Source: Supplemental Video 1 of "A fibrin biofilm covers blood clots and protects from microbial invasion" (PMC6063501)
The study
The authors ask how fibrin is arranged at the outer, air-exposed face of a blood clot, using clots made from human whole blood, plasma or purified fibrinogen, and mouse models.

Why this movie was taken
It follows clotting at the edge of a drop of human plasma, where liquid meets air. The plasma was diluted by half in buffer with 5 mM CaCl2 and spiked with fibrinogen labelled with Alexa Fluor 488 (green); green therefore reports fibrinogen and the fibrin made from it. Thrombin (0.5 U/ml) was added to the drop to start clotting, and imaging began immediately. There are no cell markers. Single panel: a 3D rendering of confocal stacks (40x oil objective, 29 slices 0.7 µm apart, stated as one stack every 60 s). The blue axes read 210 µm in X and Y and 20 µm in Z. The printed clock runs from 1 to 3,600 s. No label marks which side of the volume is air.

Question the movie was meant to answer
Where and when does labelled fibrin(ogen) appear in the imaged volume after thrombin is added, and what form does it take at the air-liquid interface and in the liquid away from it?

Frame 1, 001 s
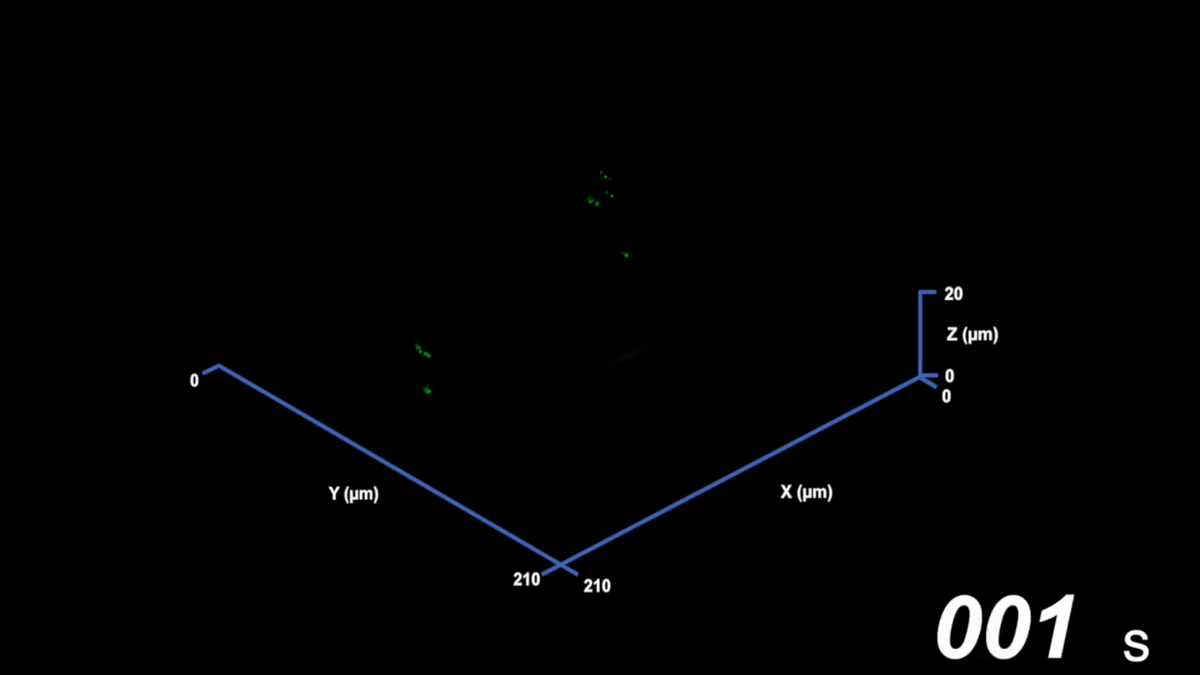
Fibrinogen in this plasma is a soluble, rod-like protein about 45 nm long, and thrombin has just begun to turn it into a solid. Thrombin clips fibrinopeptides from the molecule's centre, exposing knobs that fit into holes at the ends of neighbouring molecules. From other work, the resulting monomers stack into half-staggered protofibrils, which bundle into fibres and branch into a gel. Calcium supports this assembly and lets factor XIIIa, itself activated by thrombin, crosslink the fibres. The drop's edge adds a second influence: proteins such as fibrinogen adsorb to air-liquid surfaces, which could concentrate and orient them there. The experiment asks whether fibrin at that boundary takes a different form from fibrin in the liquid.

At 1 s there is no visible network. Fibrinogen must already be present, so the nearly dark volume suggests that it is still dispersed, too dilute in each voxel to show at this display setting. The few scattered bright puncta are probably small aggregates of labelled fibrinogen, perhaps present before thrombin, though very early fibrin clumps cannot be excluded. A barely detectable streak away from them could be protein gathering at the interface, but one frame cannot establish that, or which side is air.

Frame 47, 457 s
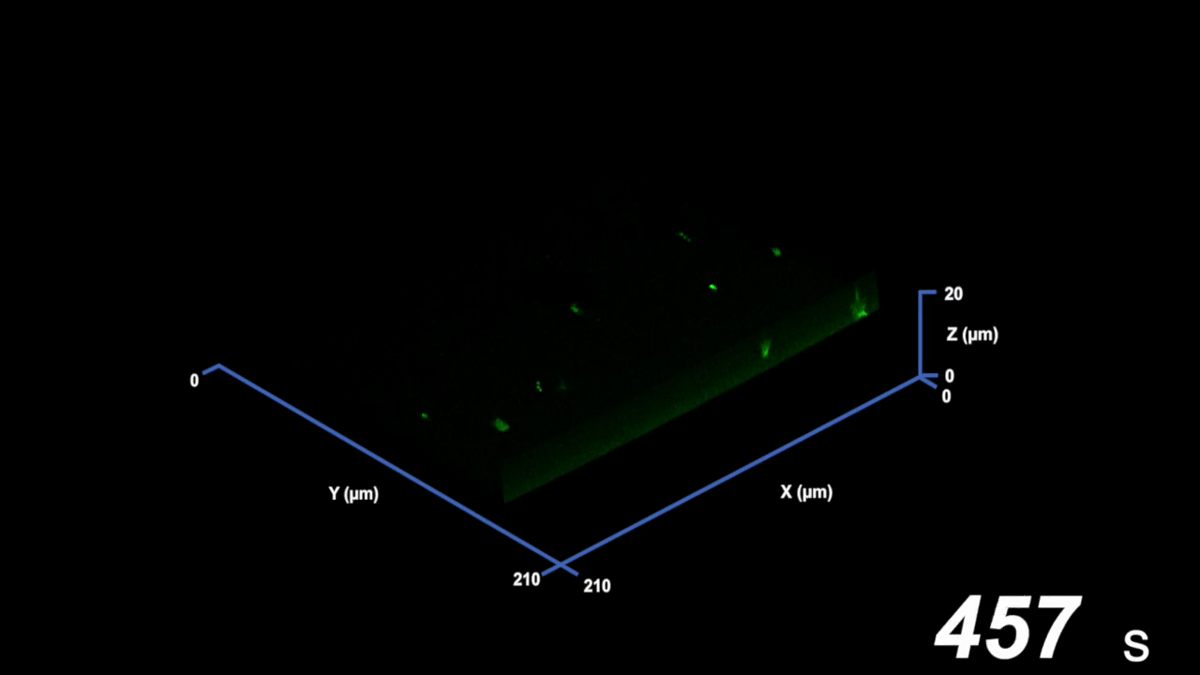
Fibrin(ogen) is building up first at one boundary of the plasma, as a smooth, continuous sheet rather than a visible fibre network. A faint, patchy band at 70 s spans the X direction by 139 s and then brightens gradually, standing upright and brightest toward its base. Clumps lie on it or to one side and the other side stays dark, so the dark side is probably air and the sheet the drop's edge. Adsorption probably concentrates fibrinogen there while thrombin converts it; a companion movie of purified fibrinogen gathering at a surface also shows an even sheet, so this form alone does not show that the protein has polymerised.

From about 209 s, two clumps stay with the sheet, one growing into streaks. They travel outward with it but also slip down its face toward its base, so the surface can hold them but is not yet rigid. Clumps farther inside change position between views, so that liquid is not yet firmly gelled. A very faint haze, strongest just behind the sheet, appears by about 279 s; it may be labelled protein gathering toward the edge. The sheet itself moves roughly 15 µm toward the dark side after 139 s, more slowly with time, so the drop is probably still spreading, although stage or focus drift could contribute.

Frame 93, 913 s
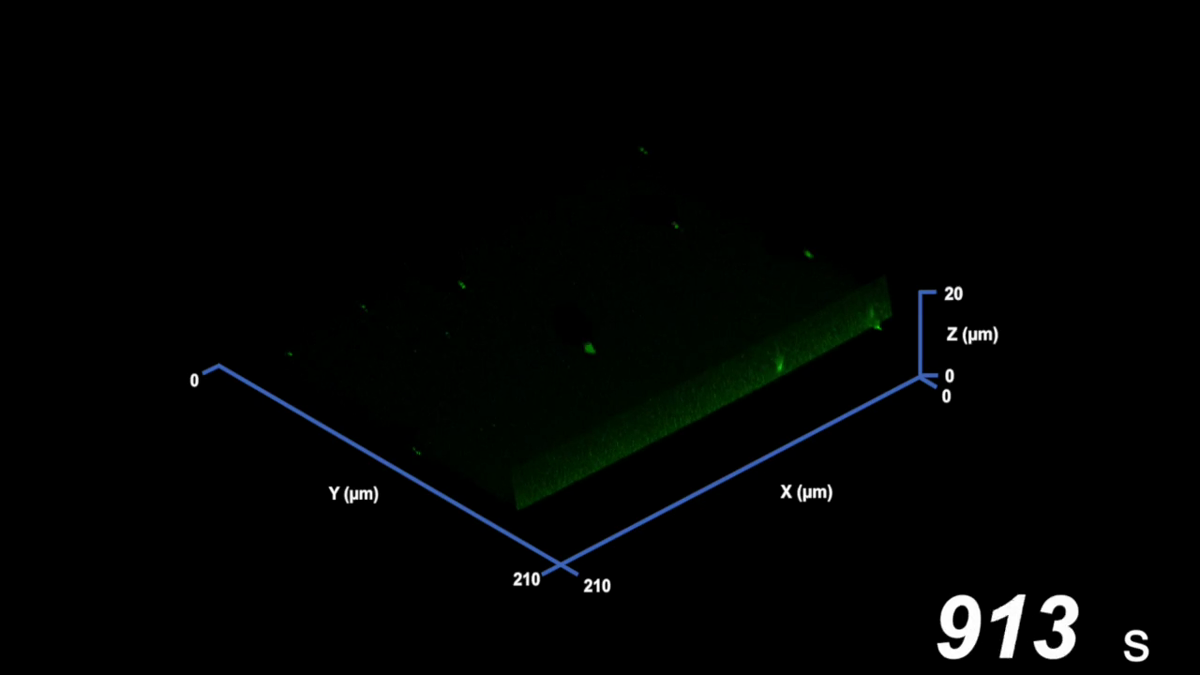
The drop's edge is now thickening its fibrin(ogen) layer and acquiring internal structure, while the liquid behind it still lags. The sheet brightens slowly until about 833 s, then a little faster by 913 s, when its smooth surface has become finely grained. That grain probably marks polymerised fibrin forming on or just beneath the adsorbed layer, though individual fibres are not resolved. The edge moves out by several more micrometres, ever more slowly. The two attached clumps go with it but keep slipping toward its base, so the layer carries them without behaving as a rigid plate.

Inside the drop, clumps keep changing position, with none clearly held in place, so no firm gel has formed there. The faint haze behind the sheet strengthens and reaches deeper into the drop, then levels off by about 830–900 s. It fades with distance from the edge and is interrupted by a few dark gaps, most of them beside a clump. The haze may be dispersed fibrinogen, small oligomers or early, fine fibrin; the gaps could be unlabelled particles, spots lacking protein or a rendering shadow. Whether the interior has begun to set depends on whether its clumps now stop moving.

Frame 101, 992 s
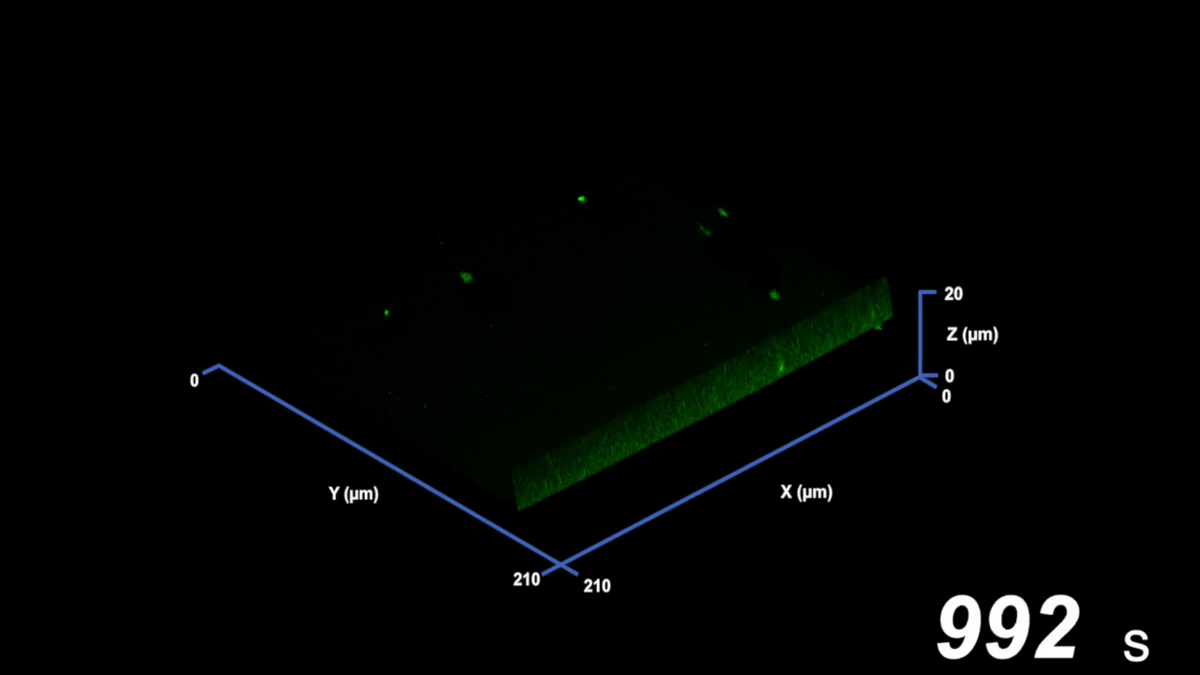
The fibrin(ogen) layer at the drop's edge is now resolving into fibres, the clearest sign so far that polymerised fibrin, not just adsorbed fibrinogen, is building there. The fine grain of 913 s has become brighter, short, wavy streaks across the whole sheet, many running through its depth. Protofibrils are probably bundling laterally, packing more label into each fibre. The change appears in one step between 962 and 982 s, when the displayed stack updates, so its true speed is unknown; axial blur may also exaggerate the upright orientation.

The sheet and its attached clumps creep outward by a further 0.7 µm or so in this step, no less than in the step before, so the new fibres have not yet arrested the edge. Behind it, the clumps seen at 913 s have gone from their places and others appear elsewhere. The interior therefore still flowed during at least part of this interval, which weakens the idea that its faint haze was already a gel; dispersed fibrinogen or unconnected fibrin oligomers fit better. The haze does not brighten while the sheet does, so it is not simply glare from the sheet.

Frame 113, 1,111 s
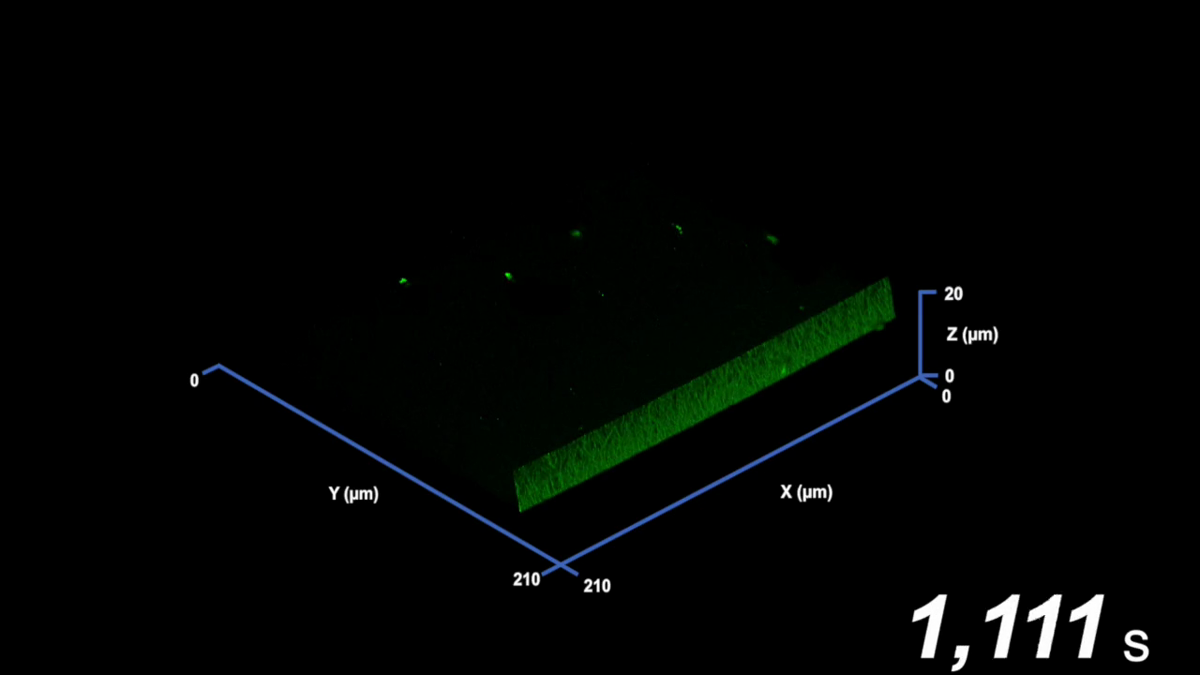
The fibrin layer at the drop's edge keeps gaining protein and becoming denser, while the plasma behind it is still fluid. The sheet brightens in two steps, by 1,051 s and again by 1,111 s, gaining about 70% in all, and its streaks are now crowded and overlapping along the whole edge. Its upper part, dimmer until now, is catching up with its base. The attached clump near its middle stands out less as the surrounding fibrin catches up in brightness. New monomers are probably joining existing fibres, so each fibre carries more label. The sheet shifts outward by roughly another micrometre, so the edge is still yielding slowly.

Inside the drop, the clumps are replaced by differently placed ones at both steps. Apart from one or two barely detectable streaks, no fibres are visible there, and the haze thins slightly as the sheet brightens. Liquid therefore still moved there until after 1,051 s. Flow and diffusion could be carrying fibrinogen to the edge and drawing down the dispersed pool, and evaporation could concentrate protein there further, so adsorption need not be the only reason the edge sets first.

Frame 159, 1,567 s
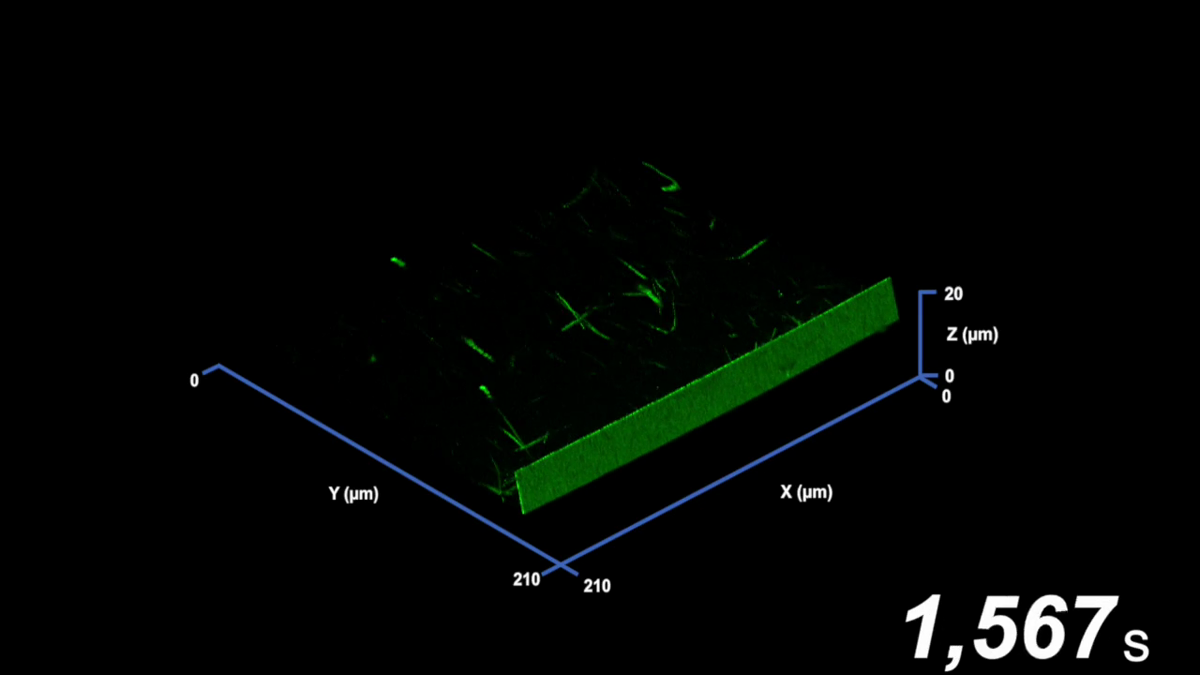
The drop now forms two kinds of fibrin: a nearly continuous film at its edge and separate fibres in the liquid behind. The edge sheet brightens evenly from base to rim, loses most of its streaks and reaches its full brightness by about 1,320–1,389 s. New fibrin probably filled the gaps between fibres below the resolution limit, although overlapping signal in the rendering could also hide them. The film's outward creep is now nearly over, after about two more micrometres.

Inside the drop, the first distinct short fibre appears by about 1,180 s, with others following by 1,260 s. They then become more numerous, longer and brighter, especially after 1,418 s. By 1,537 s they are commonest in mid-drop, some 45–85 µm behind the film, rather than against it, although low-lying fibres just behind the film would be hidden by it. Monomers and protofibrils are probably joining and bundling into them from the dispersed pool, so fibres can arise in the liquid without starting from the film. A cluster by one end of the sheet stays in place from about 1,389 s, and short fibres project inward from the film by 1,537 s, suggesting that fibrin is anchored there. Farther in, many fibres do not match between views, so no continuous, fixed gel is evident, though finer strands could be too dim to see.

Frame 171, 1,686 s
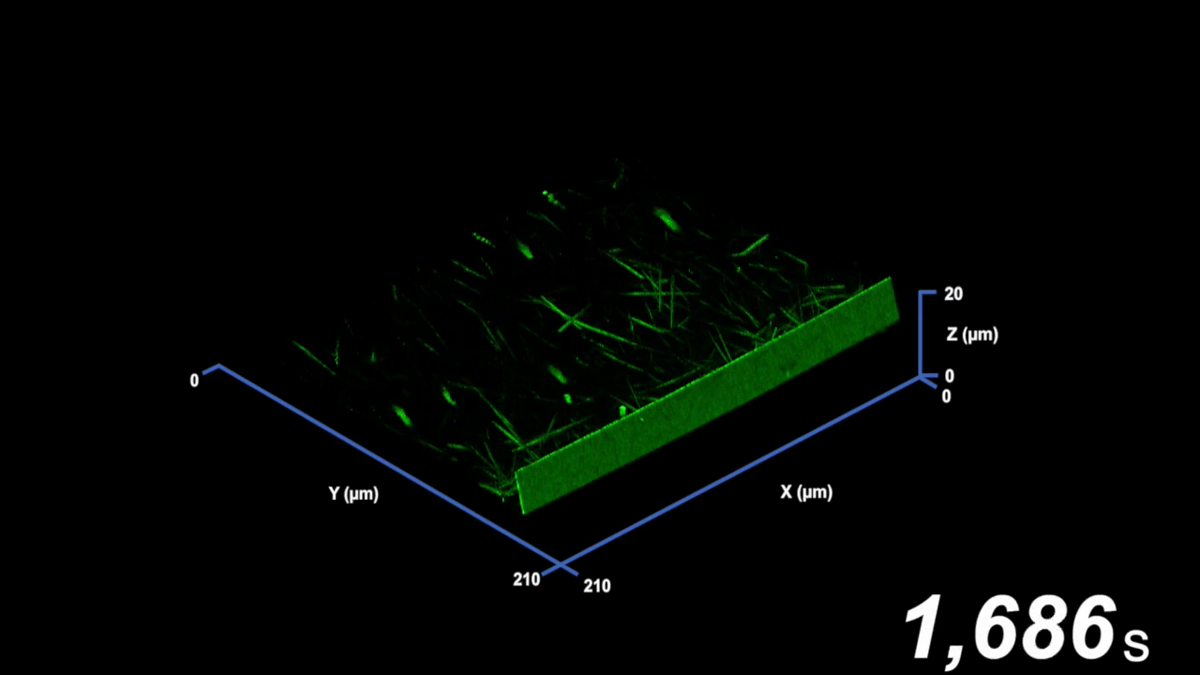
The liquid behind the edge is starting to set, with a fixed fibrin scaffold that took hold in mid-drop and is now filling in most strongly beside the film, while some liquid still moves through it. A pair of crossed fibres in mid-drop keeps its place from 1,567 s to 1,686 s as its arms lengthen. A second crossing nearer the film appears by 1,627 s and is still there at 1,686 s. Fibres against the film's inner face were fewer than in mid-drop at 1,567 s, match them by 1,627 s and clearly outnumber them by 1,686 s. The film may therefore favour new fibres or hold drifting ones, but it is not the only place where the scaffold begins. Anchored fibres probably grow by capturing monomers and protofibrils.

The gel is not yet closed. Bright clumps change position between 1,627 and 1,686 s, and a few rows of dots deep in the drop are probably clumps shifting between successive optical slices. Pores therefore seem wide enough for aggregates to pass. The film itself barely changes, so most newly visible fibrin now forms in the interior.

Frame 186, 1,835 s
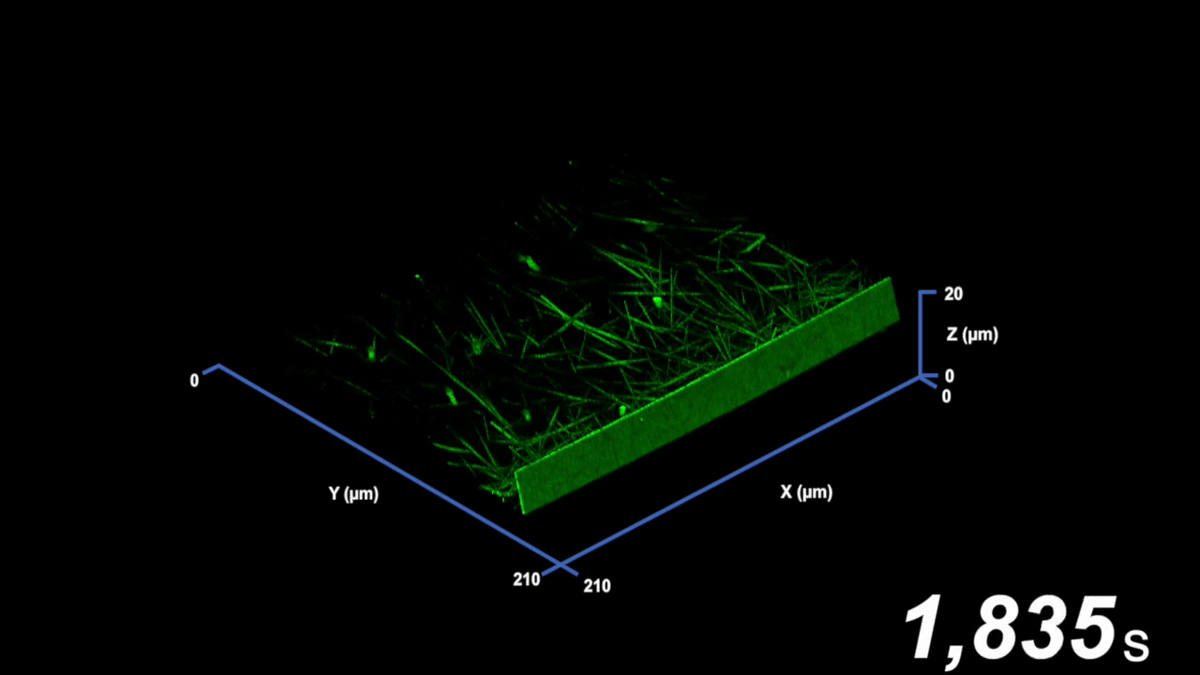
The fixed fibrin scaffold is spreading inward from the film and filling in, so the liquid nearest the edge is setting before the deeper liquid. In steps at 1,765 s and 1,835 s, fibres behind the film become more numerous and begin to overlap as far in as the two crossings. Both crossings hold their places, as does a forked fibre farther in, while fresh fibres fill the spaces around them. Existing fibres probably serve as attachment sites for new protofibrils, and protein concentrated near the edge may help this zone lead.

By 1,835 s a bright clump sits at the second crossing. It may have been caught by the mesh, but only its staying there would show that. Deeper in, fibres remain sparse and clumps still change position at both steps, so that liquid is not yet held.

The film changes little, although faint streaks are visible on it again at 1,835 s, perhaps from fibres joining its inner face; its fibrous texture may therefore not have been simply a passing stage.

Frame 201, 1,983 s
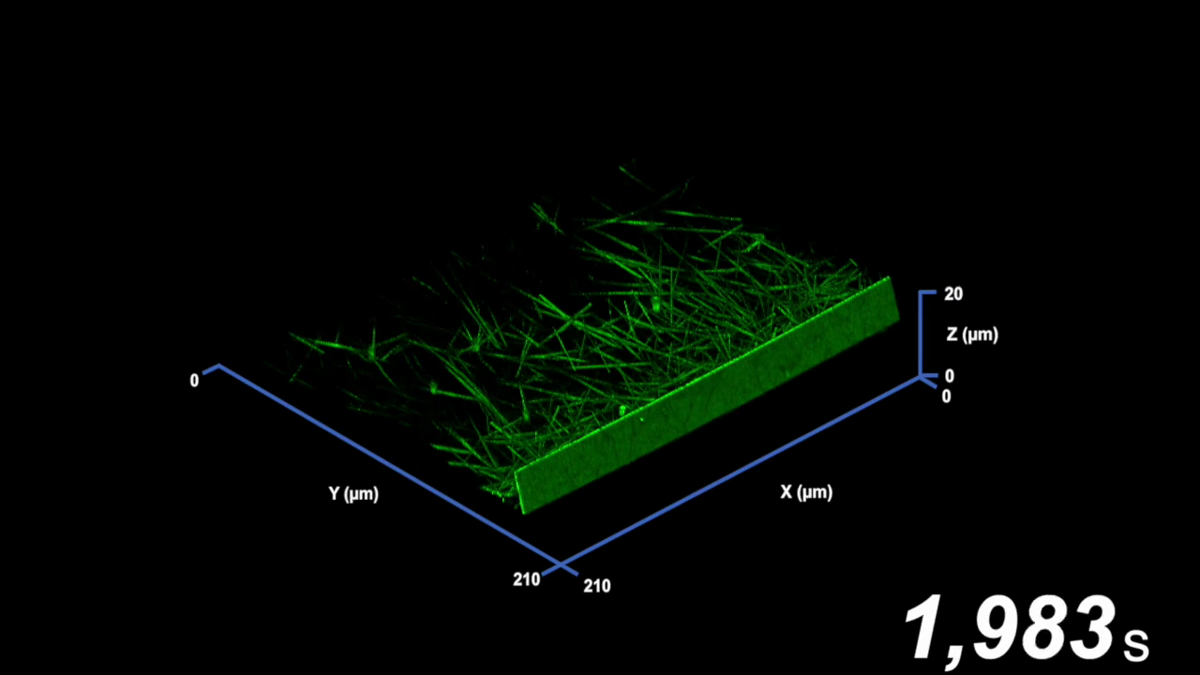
Fixed fibrin now reaches much deeper into the drop, so more of the liquid is setting, although its deepest part can still move. In steps by 1,934 s and 1,983 s, fibres between the film and mid-drop become denser and overlap more, while the crossings and the deeper fork hold their places. Farther in, a clump that bore a few short arms at 1,835 s sits in the same place at 1,983 s as the hub of a star of longer fibres. Such hubs may nucleate fibres or simply gather passing ones, so the scaffold need not grow only from the film inward.

The mesh probably now holds some aggregates: a dimmer, smaller signal remains at the second crossing, and a clump nearer the film stays put. Yet one deep clump is gone by 1,934 s, and another, seen there then, is gone by 1,983 s, so open liquid persists. The film changes little, leaving most visible growth inside the drop.

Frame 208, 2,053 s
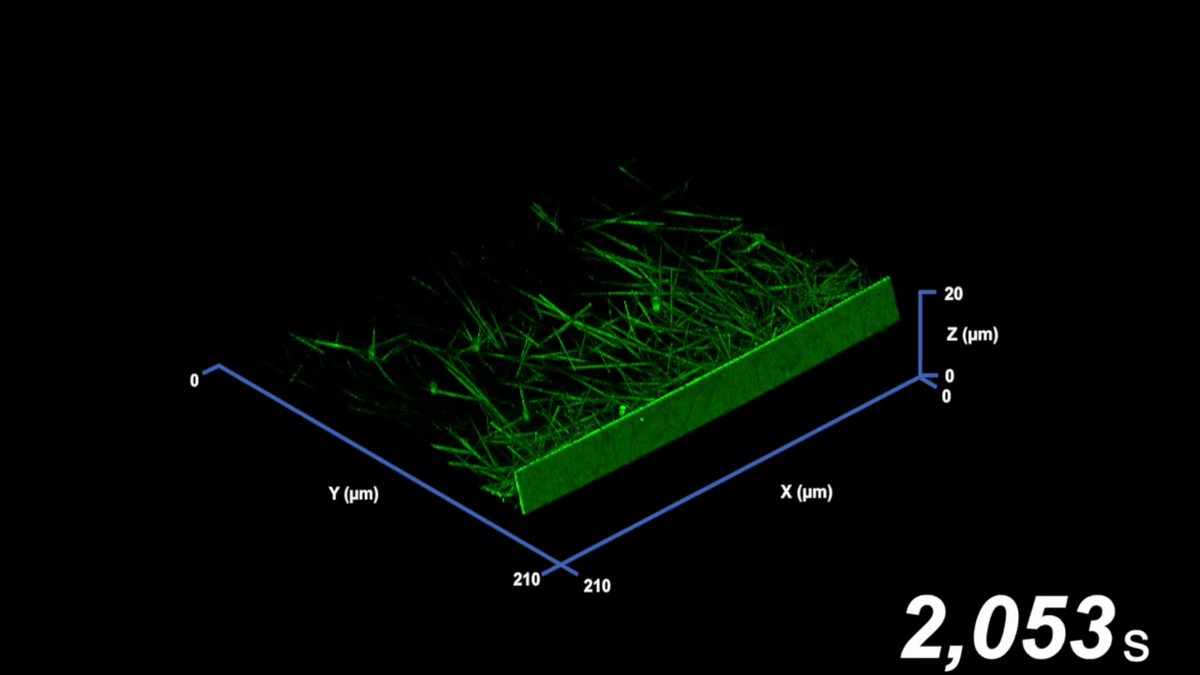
The clot shows no new growth over these 70 s, but this probably does not mean that fibrin assembly has paused. The film, the crossings, the starred hub and even the faintest deep fibres and clumps are unchanged, although deep clumps had been shifting at every recent update. The display is therefore most likely still showing the stack seen at 1,983 s, so the stillness cannot be read as the deep liquid having gelled.

Underneath, thrombin is probably still releasing monomers that join the scaffold, and factor XIIIa may be crosslinking fibres already in place, which this label would not reveal. The next changed view will be the real test: if the deep fibres around the star keep their places while gaining length or neighbours, that region is joining the fixed mesh; if they are replaced, liquid still moves there.

